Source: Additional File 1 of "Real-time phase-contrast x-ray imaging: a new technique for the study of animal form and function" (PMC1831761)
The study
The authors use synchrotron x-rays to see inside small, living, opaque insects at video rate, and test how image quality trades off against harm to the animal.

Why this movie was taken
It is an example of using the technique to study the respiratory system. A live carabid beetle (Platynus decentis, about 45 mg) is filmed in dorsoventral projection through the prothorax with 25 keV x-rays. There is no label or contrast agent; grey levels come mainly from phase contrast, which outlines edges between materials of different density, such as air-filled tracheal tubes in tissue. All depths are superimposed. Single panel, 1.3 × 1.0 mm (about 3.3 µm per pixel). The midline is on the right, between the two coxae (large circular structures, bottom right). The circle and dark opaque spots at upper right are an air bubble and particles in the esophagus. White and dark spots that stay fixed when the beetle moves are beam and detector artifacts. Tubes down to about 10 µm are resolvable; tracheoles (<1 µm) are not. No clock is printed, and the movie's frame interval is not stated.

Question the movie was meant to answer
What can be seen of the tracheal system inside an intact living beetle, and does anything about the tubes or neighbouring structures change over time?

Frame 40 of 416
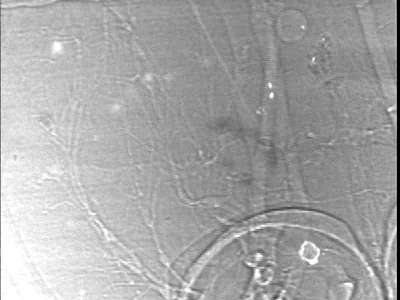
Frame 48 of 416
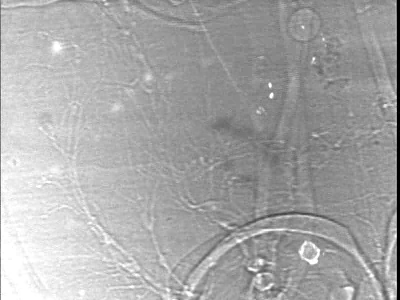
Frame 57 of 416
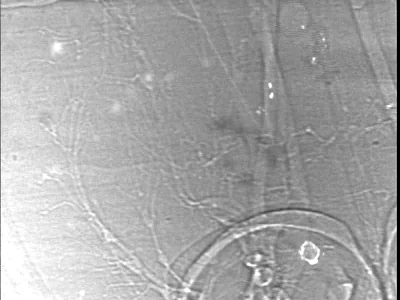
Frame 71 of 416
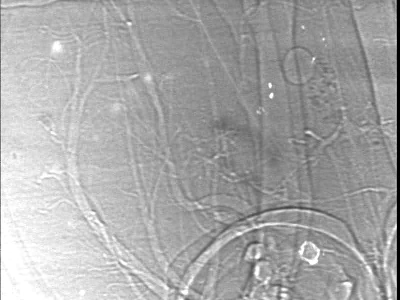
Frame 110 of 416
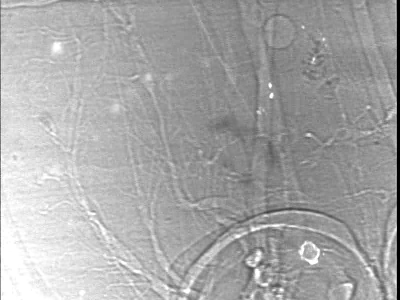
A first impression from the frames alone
The esophageal contents run forward a few frames before the tracheae close. Seen: the bubble is already far forward at frames 107 and 297 while the trunk is still broad; the notes record a similar lead in all six squeezes, though on release the gut returns about in step with the tubes. Inference: rising pressure moves soft, fluid-filled gut before it exceeds the buckling threshold of stiffer tubes, or gut or abdominal muscle fires first. The asymmetry between onset and release suggests a threshold-like collapse. The lead could reveal where the squeeze starts.

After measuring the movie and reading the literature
Beetle's gullet moves just before breathing tubes squeeze
In six of six squeezes filmed in one beetle, a bubble in the gullet slides forward about 0.05 to 0.2 seconds before the main breathing tube narrows, but what causes the delay is untested.

A live carabid beetle repeatedly squeezes the air tubes of its prothorax. The first reader saw a bubble in the esophagus slide forward before the tubes close. The cause cannot be tested here: no pressure, abdomen, muscle or spiracle was recorded. The timing can.

The lead is real in this animal. In six of six squeezes the bubble passes 30% of its travel before the trunk passes 30% of its narrowing, by 1.4, 2.2, 1.8, 3.0, 2.2 and 6.1 frames. Measured against the rigid coxal rim the leads barely change, so whole-body movement does not create them. At 30 frames per second, if the file keeps that rate, this is about 50-200 ms. The effect is small: at the 50% level two of six intervals include zero, one baseline choice cuts squeeze three to half a frame, and two halves of one trunk segment differ by up to 1.7 frames. Food particles confirmed the timing in one squeeze and could not be matched in two others. I found no duplicated frames or stale video blocks.

The tubes close in a graded order on average: lower trunk 2.5 frames after the gut, upper trunk 4.4, one thin tube 6.3.

The explanation offered was a pressure threshold. It is only partly supported. In squeezes 1, 2 and 5 the trunk stays narrow while the bubble goes back 13-23 pixels beyond where it was at closing, which suggests delay or hysteresis. In squeezes 3 and 4 the difference is within error, and squeeze 6 is reversed. I withdraw my earlier six-of-six statement on this point. The claimed contrast between onset and release is weak: the gut leads release in four squeezes and trails in two.

The gut is not a plain pressure gauge. Before squeeze 6 it creeps forward 32 pixels with the trunk open. Small posture shifts precede four squeezes, including the two with the longest leads. Squeeze 5, with no rim movement beforehand, still leads by 2.2 frames.

My preferred account, about 45%, is loosely held gut displaced at once and tubes narrowing later. Independent muscle action (25%) and a static threshold (20%) remain open; flattening along the beam would be missed.

The source legend and Figure 1c,d report movement and collapse but no order. The nearest paper opened, on Zophobas, proposes gut sliding without observing it directly. A 2008 carabid paper was not available. The other two movies cannot test the effect.

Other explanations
1. Gut muscle or posture acts first, independent of pressure (about 25%). For: S6 creep with open trunk; backward gut steps at frames 85-91 and 337-343 with almost no trunk change; small posture shifts precede S1, S2, S4 and S6, including the two longest leads. Against: S5 has 0 px rim movement before onset, and still leads by 2.2 frames; S3 has little and leads by 1.8 (0.5 at worst).

2. Static threshold on shared pressure, the first reader's idea (about 20%). For: gut first, and in S3 and S4 closing and reopening occur at similar bubble positions. Against: in S1, S2 and S5 the trunk stays narrow while the gut goes back 13-23 px, which a single threshold does not predict.

3. Projection effect (about 10%): flattening along the beam would not narrow the tube in this view, so compression could start earlier. Trunk brightness and wall contrast show no clear earlier change, but this cannot be excluded.

4. Video artefact: not supported. No duplicate frames; unchanged-pixel fraction about 0.1 in both gut and trunk at onsets.

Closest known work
Nearest opened: PMC6465363, Pendar et al. 2019, Zophobas hemocoel pressures. Same: proposes that esophagus and crop slide from abdomen to thorax during pumping, with compressed thoracic tracheae making room. Differs: it states gut movement was not directly observed, and gives no gut-versus-trachea timing in the passages read. New here: the measured order, gut before trunk, in 6 of 6 squeezes of one carabid.
PMC1831761 (source, passages read): reports that gut contents move during compression, without timing.
PMC5007674 (opened, passages): bell cricket air sac parts compress out of phase; 0.5 s per volume, no gut timing found.
PMC3061581 (opened, passages): Manduca pupa MRI of gut and air sacs at 316 ms per frame; no gut-trachea order found.
Not found or opened: Socha et al. 2008 (carabid tracheal compression) and Simon et al. 2010 (caterpillar gut piston), both cited by PMC6465363. Either could already contain related timing.

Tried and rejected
My first statement that closing and reopening differ in all six squeezes used the frame after each crossing, which inflated the difference. With interpolated crossings it holds clearly in 3 of 6, so I withdrew it. The gut-fraction lines of a check have a one-frame offset and are not used.
Wall-to-wall dark-edge width jumped between tube edges. Muscle-edge, coxal and trunk-base indices were too noisy or posture-driven; some put the trunk base or coxa before the gut at single squeezes. Whole-movie cross-correlation gives only a +1 frame lag, r 0.93 against 0.92 at zero. Bubble tracking is unreliable at frames 404-416.

